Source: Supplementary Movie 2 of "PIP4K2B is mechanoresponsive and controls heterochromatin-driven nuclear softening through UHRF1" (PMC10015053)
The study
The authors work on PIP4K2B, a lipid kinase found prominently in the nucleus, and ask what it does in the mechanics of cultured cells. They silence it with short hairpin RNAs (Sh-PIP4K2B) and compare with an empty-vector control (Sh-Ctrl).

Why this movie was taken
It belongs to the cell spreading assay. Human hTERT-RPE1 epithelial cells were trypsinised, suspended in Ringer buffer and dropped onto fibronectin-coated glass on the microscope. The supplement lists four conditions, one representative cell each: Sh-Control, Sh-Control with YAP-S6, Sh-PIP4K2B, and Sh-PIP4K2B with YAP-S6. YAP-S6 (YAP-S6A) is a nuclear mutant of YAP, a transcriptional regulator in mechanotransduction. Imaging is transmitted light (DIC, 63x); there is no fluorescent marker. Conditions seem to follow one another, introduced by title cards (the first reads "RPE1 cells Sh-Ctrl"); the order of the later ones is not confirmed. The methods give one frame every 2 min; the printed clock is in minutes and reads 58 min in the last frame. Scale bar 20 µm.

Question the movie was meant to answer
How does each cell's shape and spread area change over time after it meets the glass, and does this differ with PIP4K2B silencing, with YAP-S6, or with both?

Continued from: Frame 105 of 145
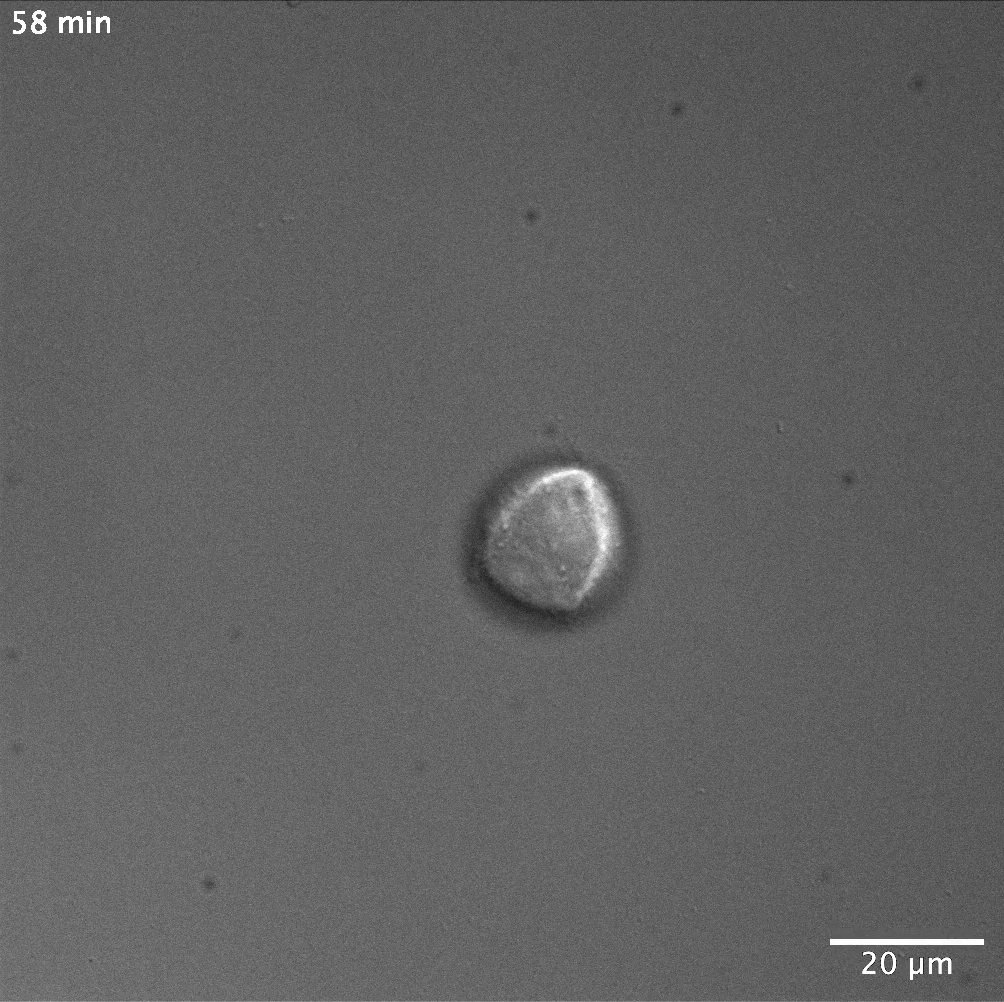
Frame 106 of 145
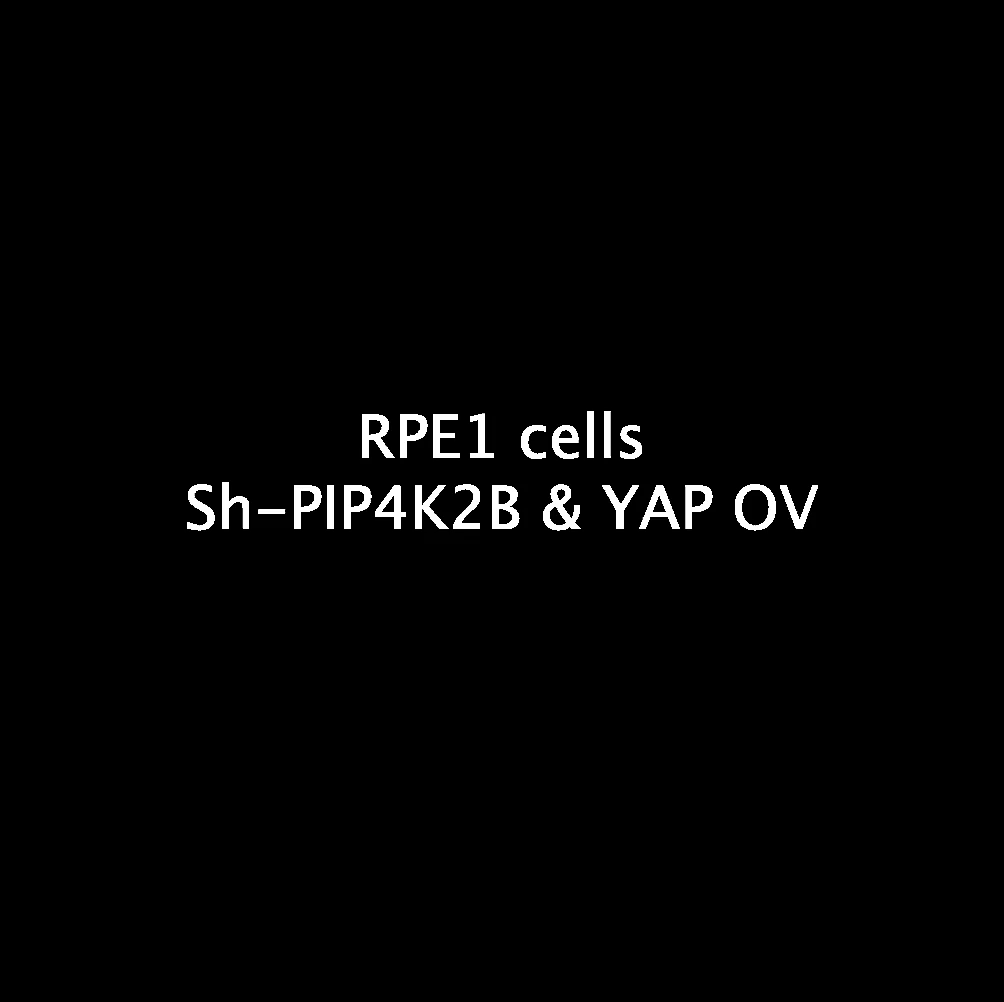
The final cell combines PIP4K2B silencing with added YAP, so it tests whether low YAP activity is a cause of the silenced cell's arrest or only its result. A round, poorly adhered cell would be expected to lose nuclear YAP anyway, and in other cells loss of YAP alone impairs spreading, through integrin and adhesion genes (PMC5440673). YAP-S6A should largely escape LATS inhibition, but being in the nucleus may not be enough: in breast cancer cells, nuclear PI(4,5)P2 and PIP3 help YAP bind TEAD (PMC11066040). No cell is visible yet.

If this cell forms a continuous lamella, missing YAP output would be a plausible limit on spreading, although YAP could also compensate through a parallel route. Added YAP did not visibly speed spreading when PIP4K2B was intact, so a large gain here would be harder to explain as a general boost. Continued arrest would point to a step YAP cannot bypass, perhaps cortical tension or altered nuclear mechanics, or to mutant YAP that cannot act fully without PIP4K2B.

The silenced recording ended at 58 minutes, still without a lamella. Starting size and stage again need checking, since a single cell may differ by chance.

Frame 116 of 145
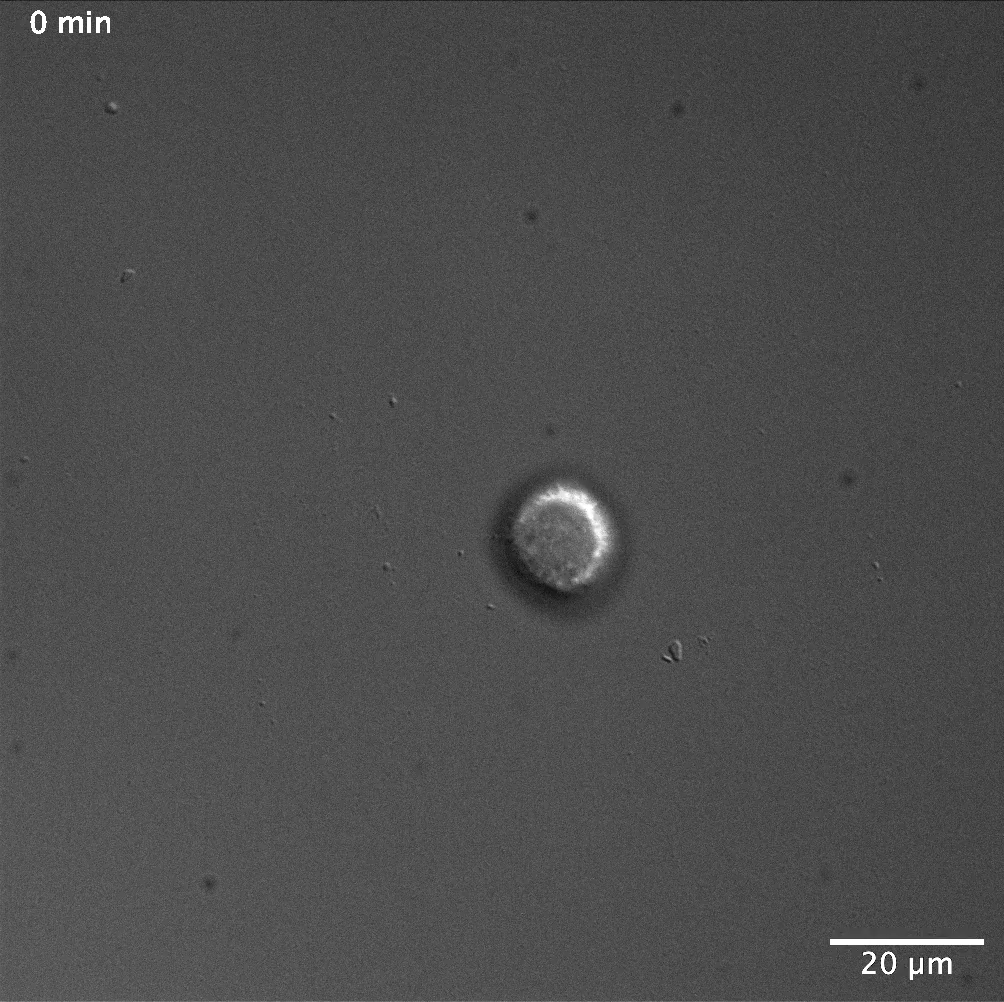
The silenced cell with added YAP meets the fibronectin still rounded by its actomyosin cortex, with no lamella and no bleb. A finely granular disc about 10-11 µm across is in focus, probably the underside near the glass, and short fine spikes fringe the body on one side. These may be microvilli or folds storing membrane, or early filopodia; one frame cannot show whether they are growing, or whether integrins have engaged.

The starting stage matches the silenced cell well: the disc is the same size, and the body is slightly smaller, with its bright part about 13-14 µm across against 16. Any wider spreading here could therefore not be credited to a larger cell or an obvious head start, although the fringe could mean slightly later contact. Both silenced cells are smaller than the cell given YAP alone, which hints that silencing limits size and YAP does not restore it, but two cells cannot establish that. The test is whether these local projections join into a continuous lamella.

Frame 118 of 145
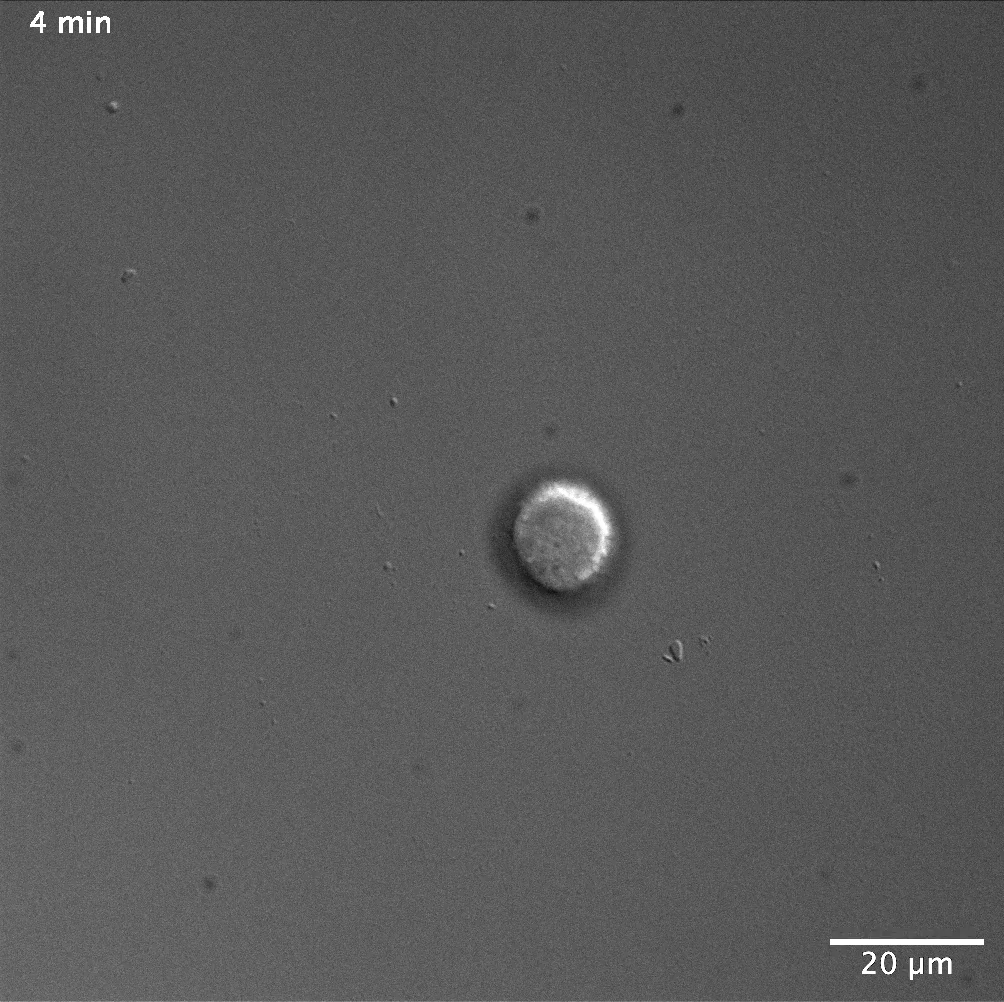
The silenced cell with added YAP has not begun to spread: 4 minutes into recording its cortex still holds it round, with no lamella, and its body stays about 13 × 14 µm. The short spikes fringing one side are still there at 2 and 4 minutes but no longer than before, and the margin stays where it was, so they are not growing into protrusions. They are probably microvilli or membrane folds, which makes early filopodia less likely.

The granular disc changes from about 11 to at most 12 µm and looks a little smoother. That could mean the base is settling and its contact widening slightly, but a small focus shift would look the same.

By this clock time the cell given YAP alone had already become a smooth disc with ruffles, whereas the silenced cell without YAP showed its first basal spikes only at 4-6 minutes. So added YAP has not given this cell an early start, but it is too soon to judge rescue.

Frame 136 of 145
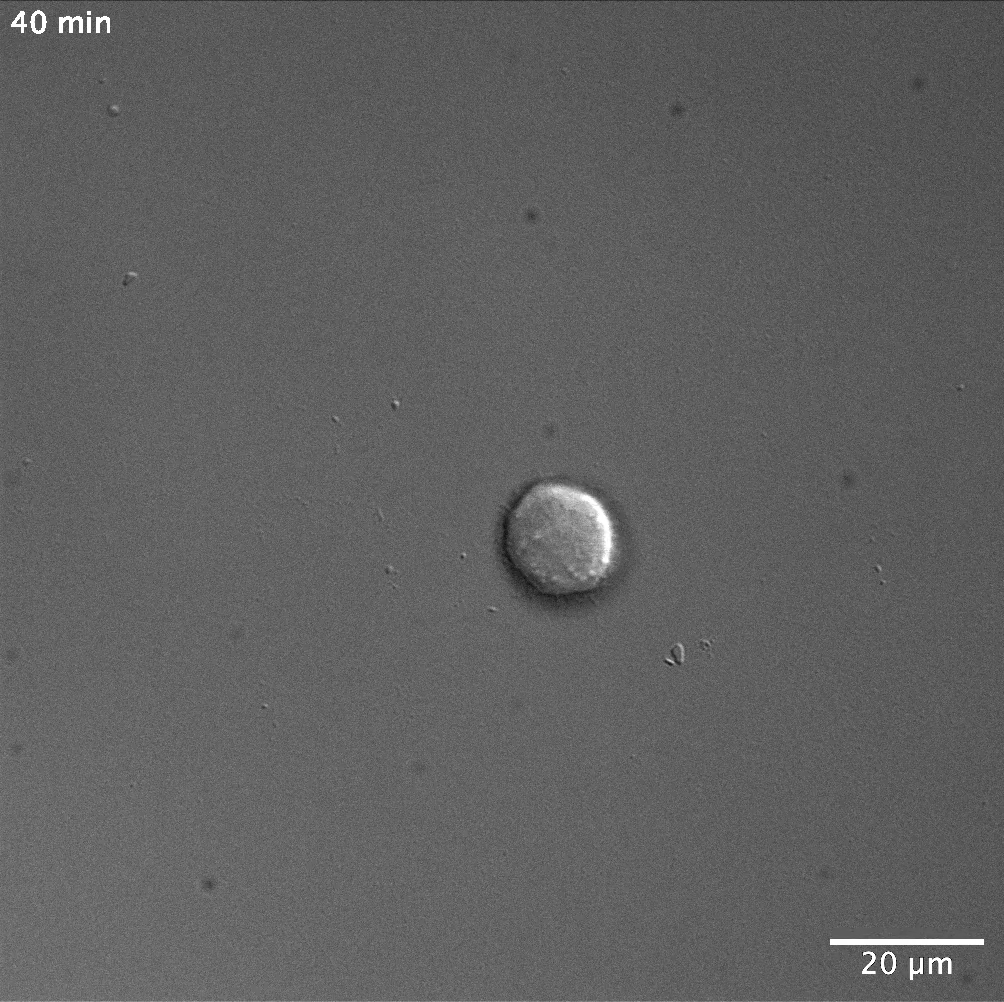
The silenced cell with added YAP settles onto the fibronectin but remains arrested before spreading. Its body grows at most from about 12.5 × 14 to 14 × 14.5 µm, nearly all of it by 22 minutes, then holds that size to 40 minutes without a lamella. The base probably widens slightly as it settles, until cortical tension balances a few weak attachments, although a focus change may contribute.

The margin becomes slightly angular, suggesting local anchoring, and carries only fine short hairs, probably filopodia or microvilli. The silenced cell without YAP at least sent out tufts 4-5 µm long, so added YAP has not strengthened protrusion here. Lumps and granules sharpen near the lower edge, perhaps as membrane folds rearrange.

With PIP4K2B intact, the YAP cell reached about 75 µm by 28 minutes. Putting more nuclear YAP into this cell is therefore not enough, provided the mutant is well expressed. A block in adhesion signalling or cortical release could lie outside YAP's reach, or the added YAP may not drive its targets fully in this nucleus; poor viability of this one cell is not excluded.

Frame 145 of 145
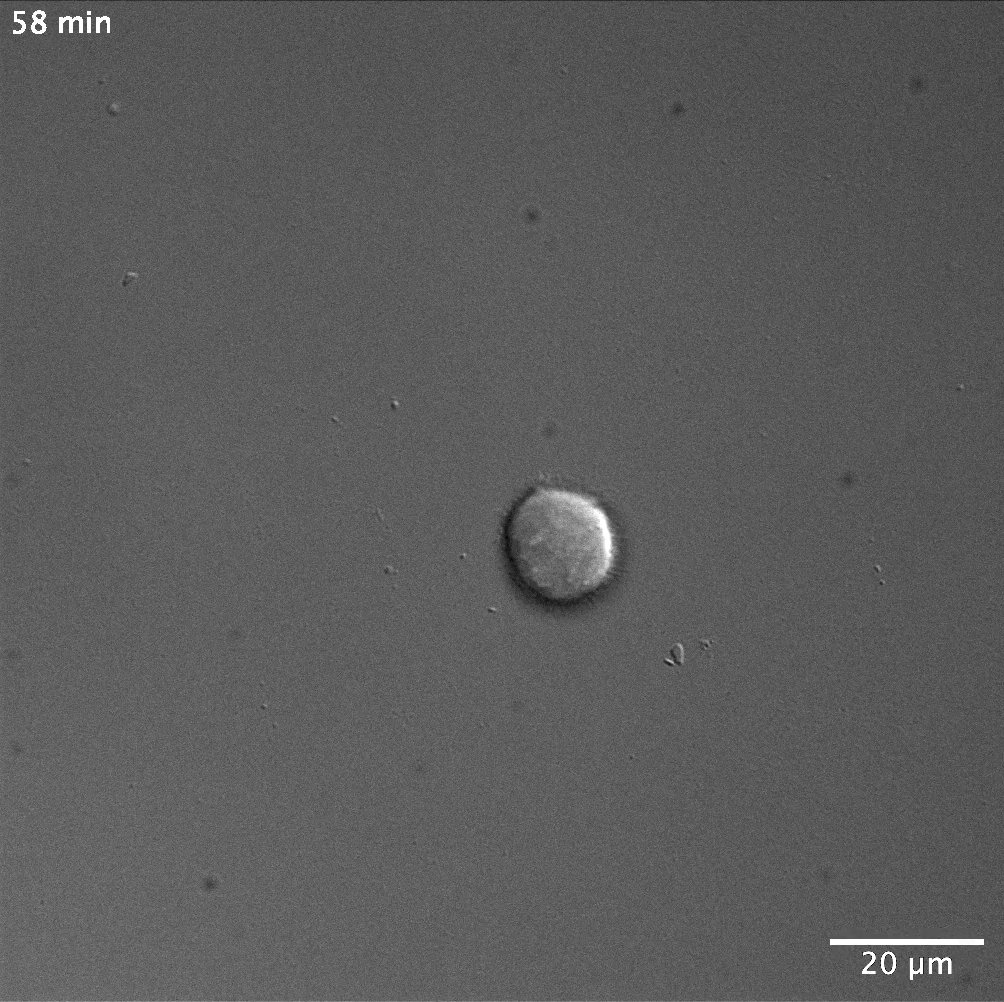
The silenced cell with added YAP stays arrested to the end of the hour: its body is still about 13.5 × 14.5 µm at 58 minutes and no lamella forms. Its cortex is not inert, though. The lumps near one edge fade at 46 minutes, partly return at 50 and fade again, so they fluctuate, by membrane movement or focus. A blunt corner stands out on the opposite margin around 52-54 minutes, and that margin draws in by about 0.8 µm. Fine hairs 1-2 µm long show beyond it, possibly retraction fibres left on the fibronectin, or filopodia. Weak attachments thus probably yield to cortical tension instead of triggering sustained Rac-driven actin growth.

Both silenced cells therefore remain compact (about 18.5 and 14.5 µm), while both cells with PIP4K2B reached 70-75 µm. Added YAP gives no visible rescue, which suggests either a block YAP output cannot bypass, in adhesion signalling, cortical release or nuclear mechanics, or mutant YAP that cannot act fully in these nuclei. In other work nuclear PI(4,5)P2 helps YAP bind TEAD (PMC11066040), but PIP4K2B knockdown in myoblasts raised nuclear PI5P without changing nuclear PIP2 (PMC4429956), so that route is uncertain. One cell per condition, with YAP levels and viability unmeasured, cannot establish this.

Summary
A detached RPE1 cell is rounded by its actomyosin cortex. On fibronectin, integrin signalling normally drives actin growth into a lamella, while tension in membrane and cortex resists; none of these molecules is labelled here. The control cell already had a lamella at 0 min. It widened from about 50 to 65 µm in 4 min, and its area reached a plateau near 3,200 µm² by 14 min. It then held at 70-75 µm wide, losing about 5% of its area, while its thick body broadened from about 26 to 40 µm, mostly after 44 min. The cell with added YAP started round, reached about 60 µm at 18 min and 75 µm (about 3,000 µm²) at 28 min, when its recording ended, and flattened its body unevenly while its lobes still advanced. The PIP4K2B-silenced cell put out short basal projections by 10 min, became angular, and stayed about 16 × 18.5 µm at 58 min. The silenced cell with added YAP stayed about 13.5 × 14.5 µm. Neither formed a lamella, so both probably stalled between attachment and self-sustaining protrusion.

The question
The movie answers partly. Shape and width over time are clear for each cell, and the contrast with silencing is large: both cells with intact PIP4K2B spread to 70-75 µm (frames 11-40 and 51-65), while both silenced cells stayed compact (frames 76-105 and 116-145). The study's Supplementary Movie 1 agrees: two more silenced cells stay round for 29 min, a control spreads to about 55 µm, and two silenced cells given UHRF1 spread to about 45-55 µm. Silenced cells can therefore still spread, which argues against general ill health as the cause. Added YAP did not visibly speed spreading in the control background and gave no visible rescue in the silenced one. Its effect on final area with PIP4K2B intact is unknown, because that recording stops at 28 min. Starting size and stage differ, the control's onset is missing, and YAP levels and the viability of these particular cells are unmeasured. So few cells cannot establish a general effect.

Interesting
The control's edge stopped advancing before most of its body flattened, whereas the YAP cell did both together. Edge advance and cortical yielding may be controlled separately. I am confident of the sequence, but not that YAP causes the difference. Height imaging with labelled actin and myosin, in many cells, would test it.

The silenced cell made local projections up to 4-5 µm long that shrank without joining into a lamella. Protrusion may start but fail to propagate, through weak adhesion-to-Rac signalling or high cortical tension; epithelial cells kept from adhering in other work likewise stay round with high cortical tension (PMC3728925). I am moderately confident of the failure and unsure of the cause. Paxillin imaging, a Rac sensor and myosin inhibition would separate these, with shRNA-resistant PIP4K2B to check specificity.

YAP's failure to rescue has two readings: a block beyond YAP's reach, or mutant YAP that cannot act in this nucleus. Nuclear PI(4,5)P2 helps YAP bind TEAD in other cells (PMC11066040), yet PIP4K2B knockdown in myoblasts left nuclear PIP2 unchanged (PMC4429956). I cannot choose; measuring TEAD target expression in the rescued cells would.

Both silenced cells started smaller (bright part about 13-16 µm, against 27 µm for the YAP cell), and those in Supplementary Movie 1 were about 17-20 µm against 25 µm for its control. Silencing may reduce cell volume, or favour small cells after days of depletion. Size is not the barrier, since silenced cells given UHRF1 spread from bodies of about 20 µm. With so few cells, my confidence in a size effect is low. Volume measurements in suspension with cell-cycle staging would test it.

